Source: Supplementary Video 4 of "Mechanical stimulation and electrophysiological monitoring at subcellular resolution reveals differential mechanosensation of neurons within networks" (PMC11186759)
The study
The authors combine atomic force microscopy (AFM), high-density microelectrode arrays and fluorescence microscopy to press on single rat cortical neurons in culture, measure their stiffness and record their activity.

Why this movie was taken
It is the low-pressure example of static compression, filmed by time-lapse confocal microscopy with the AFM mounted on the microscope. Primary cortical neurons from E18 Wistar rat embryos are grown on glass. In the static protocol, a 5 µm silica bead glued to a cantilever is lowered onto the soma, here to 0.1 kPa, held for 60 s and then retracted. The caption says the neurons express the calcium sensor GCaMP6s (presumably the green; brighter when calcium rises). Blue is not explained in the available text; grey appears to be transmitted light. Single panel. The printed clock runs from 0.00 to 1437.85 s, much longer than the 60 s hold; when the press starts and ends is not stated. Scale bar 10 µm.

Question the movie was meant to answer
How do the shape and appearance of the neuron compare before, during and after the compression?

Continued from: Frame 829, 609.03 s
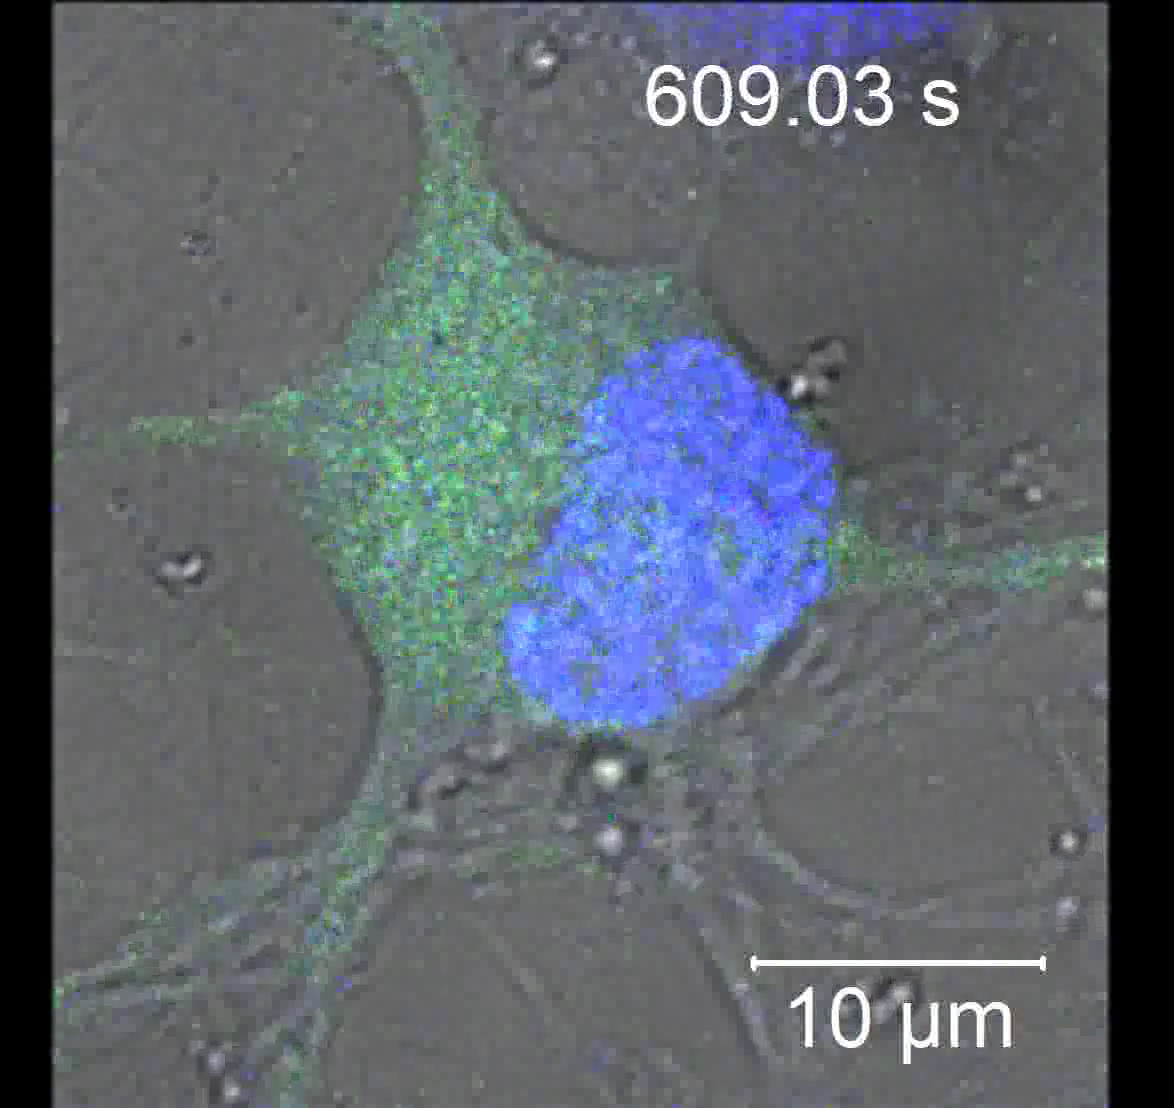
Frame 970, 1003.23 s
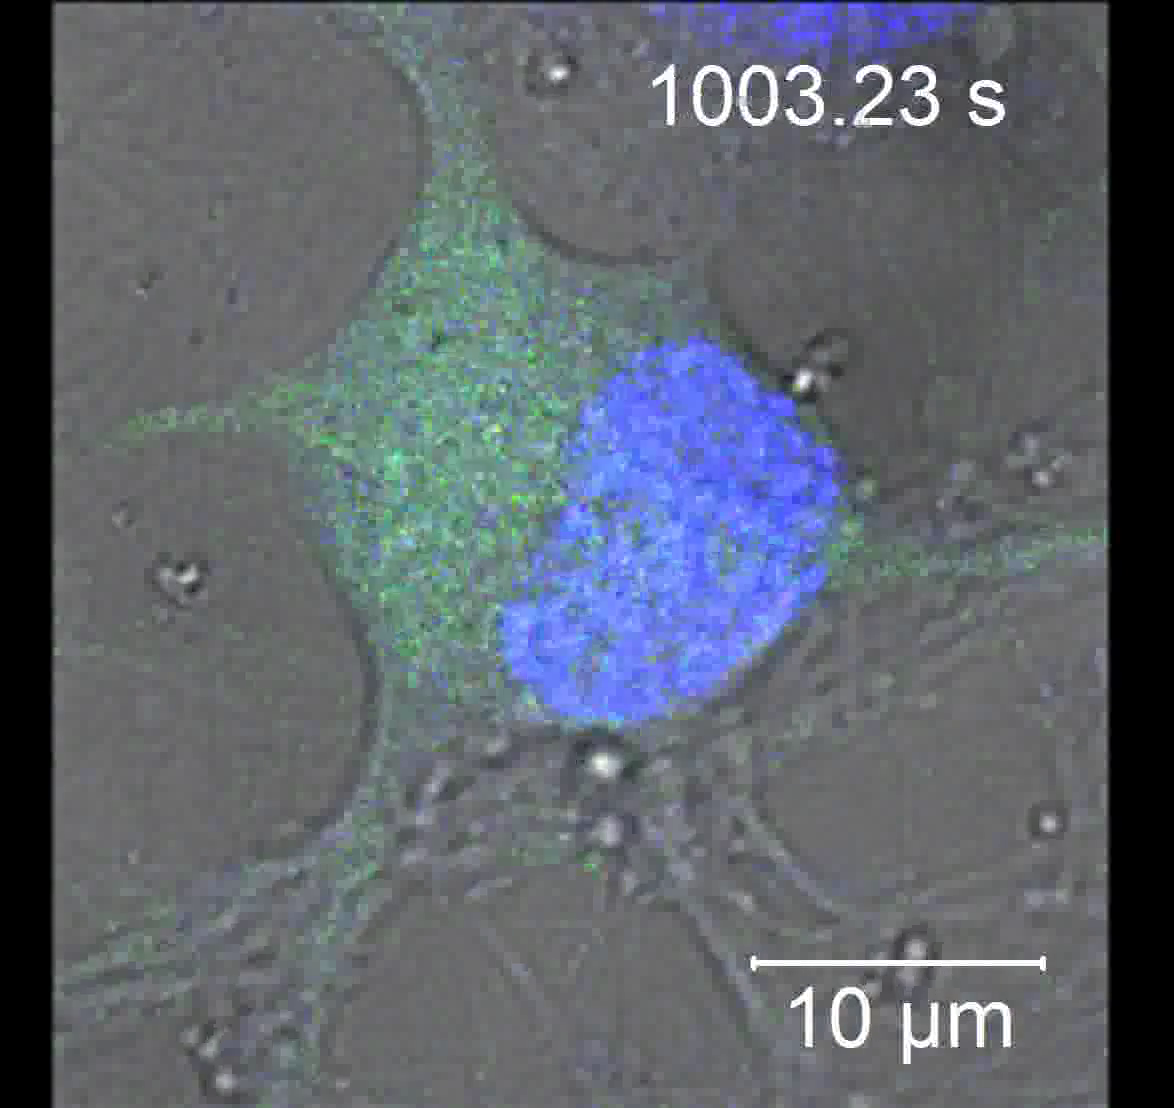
The neuron keeps its partly recovered form for another six and a half minutes, now over 15 minutes after the presumed release. The nucleus stays near 11.5 × 13.2 µm with its shallow notch toward the cytoplasm, and its border shifts by no more than a few tenths of a micrometre. Both the elastic recovery and the small remainder therefore appear durable, with no late swelling, nuclear collapse or soma rounding.

The surrounding network keeps remodelling slowly. The upper neurite bends by another tenth or two of a micrometre, the neighbour's nucleus creeps sideways by roughly another half micrometre, and fine processes near the soma rearrange. Nearby particles move in different directions, so uniform stage drift cannot explain this; neurite tension and cytoskeletal turnover probably contribute, although loose particles may move by themselves.

GCaMP6s dims by about a fifth in the soma and by more in the upper neurite, but remains diffuse. Bleaching, with the neurite also slipping out of focus, could explain this as well as falling calcium. There is no sustained rise suggesting membrane leakage, though brief transients between frames about 5 s apart could be missed.

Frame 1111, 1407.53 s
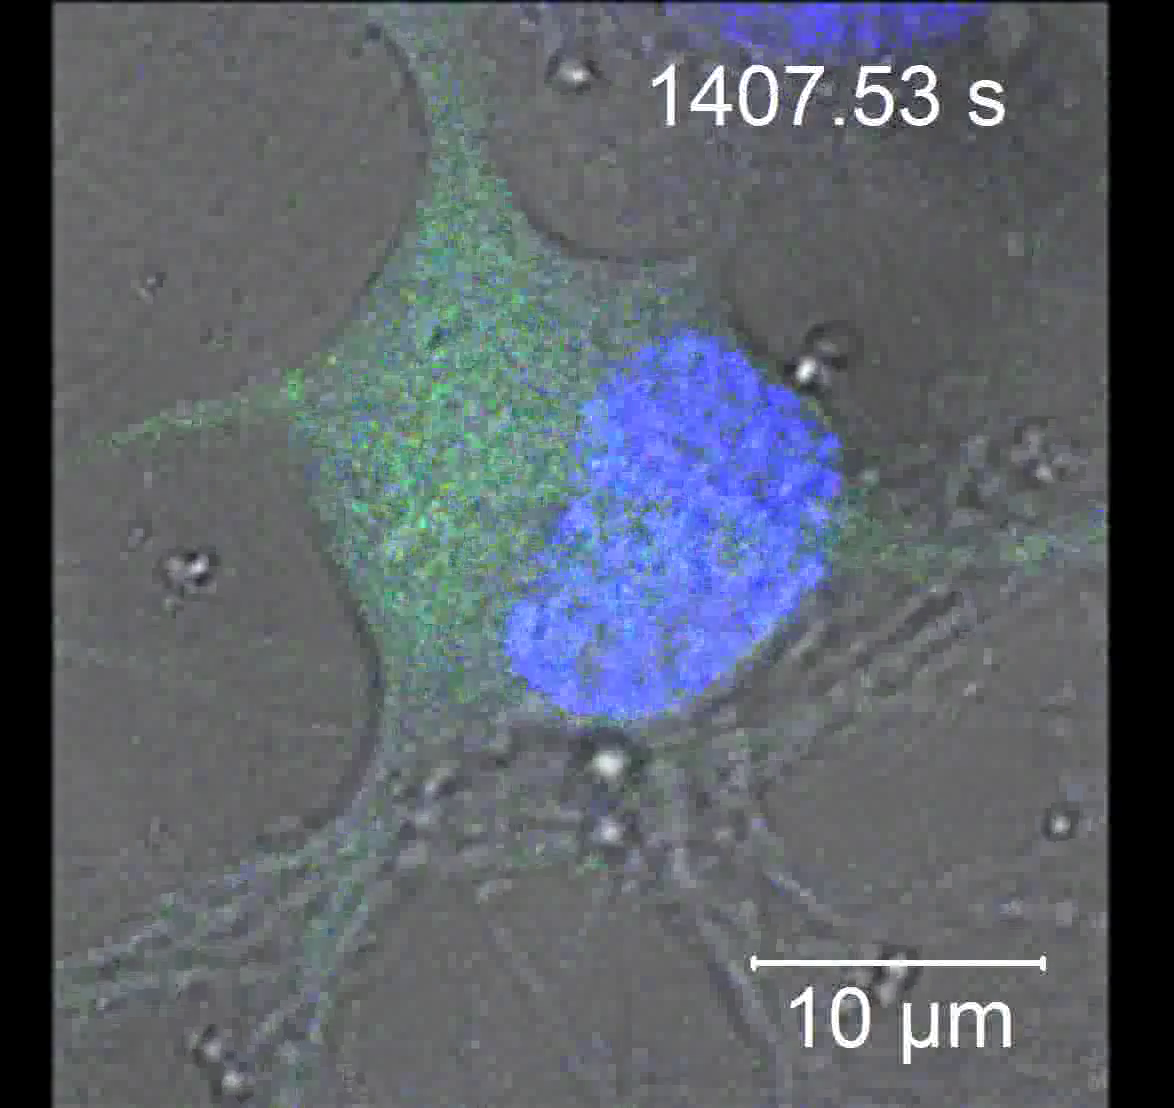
The neuron keeps its partly recovered form for another seven minutes, now about 22 minutes after the presumed release. The nucleus spans roughly 11.5 × 13.2 µm and still carries only a shallow notch toward the cytoplasm, while the concave soma margins hold between anchored neurites, so adhesion and cortical tension probably remain intact. The nucleus is still about 1 µm longer than before the press and its notch has not deepened again, so a small lasting change of shape seems likely, although a different focal level cannot be excluded.

The neighbour's nucleus creeps another few tenths of a micrometre and the fine processes beside the soma rearrange, consistent with slow cytoskeletal remodelling. The pressed nucleus and several nearby particles shift by about 0.2 µm or less together, so slight drift contributes here; a loose particle moving the other way is probably unattached.

GCaMP6s stays dim and diffuse, fading a little further in the neurite on the nuclear side, probably through bleaching or defocus. No sustained calcium rise, blebbing or retraction suggests delayed injury, although brief transients between frames about 5 s apart could be missed.

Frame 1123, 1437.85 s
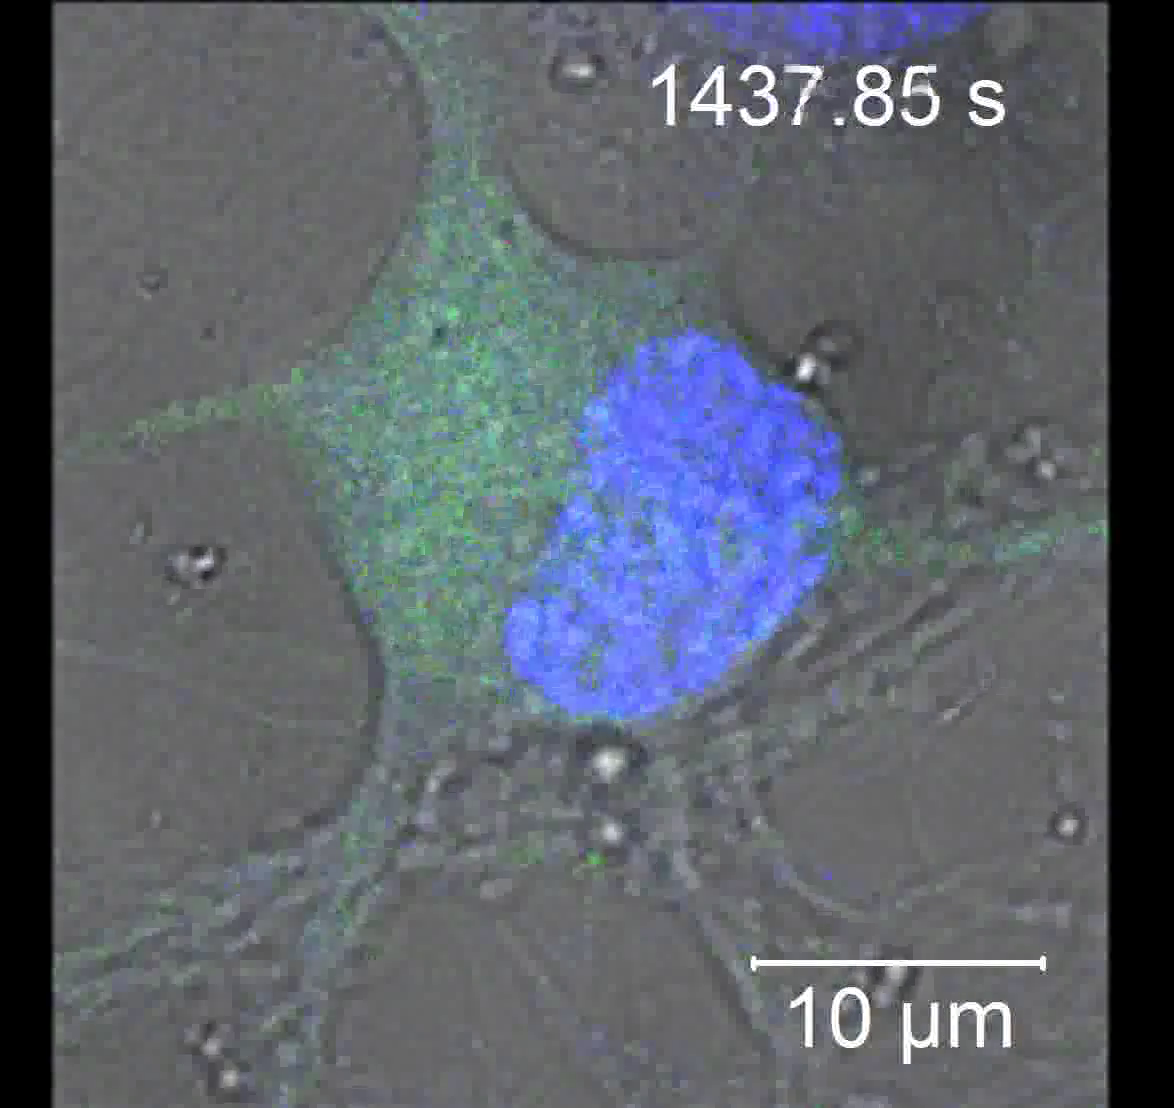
The neuron keeps its partly recovered form to the end of the movie, almost 23 minutes after the presumed release. Its nucleus, shallow notch and concave soma margins stay put to within the flicker, so nuclear and cortical mechanics look stable. The gentle press therefore left no visible injury, although the slightly larger, less notched nucleus leaves a small lasting deformation or a different focal level unresolved.

GCaMP6s stays diffuse and steady in the soma, in frames about 5 s apart, so a sustained calcium rise remains unlikely. The neurite on the nuclear side regains about a quarter of its signal, so its earlier fading was not simply progressive bleaching, as I had favoured; focus or neurite movement probably contributed.

A small GCaMP6s spot among the fine processes below the soma is easier to see now, but it has been at nearly the same place since before the press. It is therefore probably a stable varicosity or sensor-containing fragment whose focus varies, rather than a new calcium event.

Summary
A resting cortical neuron holds its shape through its cortex, cytoskeleton, nucleus and anchored neurites, and keeps calcium low with pumps and exchangers. From 0 to 13 s this cell showed dim, even GCaMP6s and a deeply notched nucleus of about 11 × 12 µm. Between 13.98 and 14.71 s the nuclear profile widened to at least 13 × 15 µm, its notch largely filled, the soma bulged and a dark organelle in the cytoplasm jumped about 1.3 µm aside, probably because the bead loaded the cell. This shape held with little creep to 74.29 s. By 75.03 s, 60 to 61 s after onset, about three quarters of the added nuclear area vanished; a smaller part relaxed over about a minute, and a remainder stayed. The response was therefore mainly elastic in the nucleus, with viscous and perhaps plastic parts clearest in the cytoplasm. The cantilever slid away at 280–283 s without dragging the cell. The neuron then stayed attached and free of obvious blebs to 1437.85 s while neighbouring processes slowly remodelled. GCaMP6s in the central soma rose by about a third during the hold and fell back afterwards, in step with an optical haze, so it cannot be read as calcium alone; no sustained rise followed release.

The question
The movie answers this partly. Before the press (0.00 s) the nucleus is compact and deeply notched in a tapering soma. During it (74.29 s) the nucleus is wider and rounder, its notch is shallow and the soma bulges by 1 to 2 µm, while the neurites stay attached. Afterwards (249.36, 283.19 and 1437.85 s) the soma outline is mostly restored and there is no visible injury, but the nucleus remains about 11.5 × 13.2 µm, with a notch about 1 µm deep instead of 2, and cytoplasmic organelles followed to 280 s remain about 1 µm out of place. Recovery is substantial but incomplete. Loading times are inferred, no side view shows height, and a focus change could mimic some widening, though it would not easily move organelles sideways. The cantilever shadow hides the transmitted-light view before and during the press.

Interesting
First, the nuclear notch fills during the press, partly reopens at the same site on release, and then stays shallower. This suggests a shape maintained by the lamina or by a neighbouring organelle such as the Golgi or centrosome, which the press may have shifted. I am fairly sure that its return is incomplete in this plane, but not of the cause. Imaging Golgi, microtubules and lamina in three dimensions, with microtubules or lamin disrupted, would test it.

Second, the dark cytoplasmic bodies recover less than the nuclear outline, and the residual nuclear widening is largest along one axis: over 1 µm remains there, against under 1 µm across it. The cytoplasm may flow while the nucleus rebounds; in other cortical neurons the nucleus is what makes the soma solid-like (PMC4377573). A different optical section could still explain part. Confidence is moderate for the organelles and low for the axis; z-stacks before and after, with mock approaches, would decide.

Third, the GCaMP6s step during the hold is unlike a typical transient. In the study's other movies, a neuron pressed briefly at 5 kPa nearly doubled its GCaMP6s signal and returned to baseline in about 7 s, whereas a neuron held at 5 kPa showed no somatic brightening. Here the rise was smaller, lasted as long as the load and followed the nuclear-label haze, so I favour optics over calcium entry, with moderate confidence. Ratiometric imaging, graded pressures and a depolarisation control would test this.

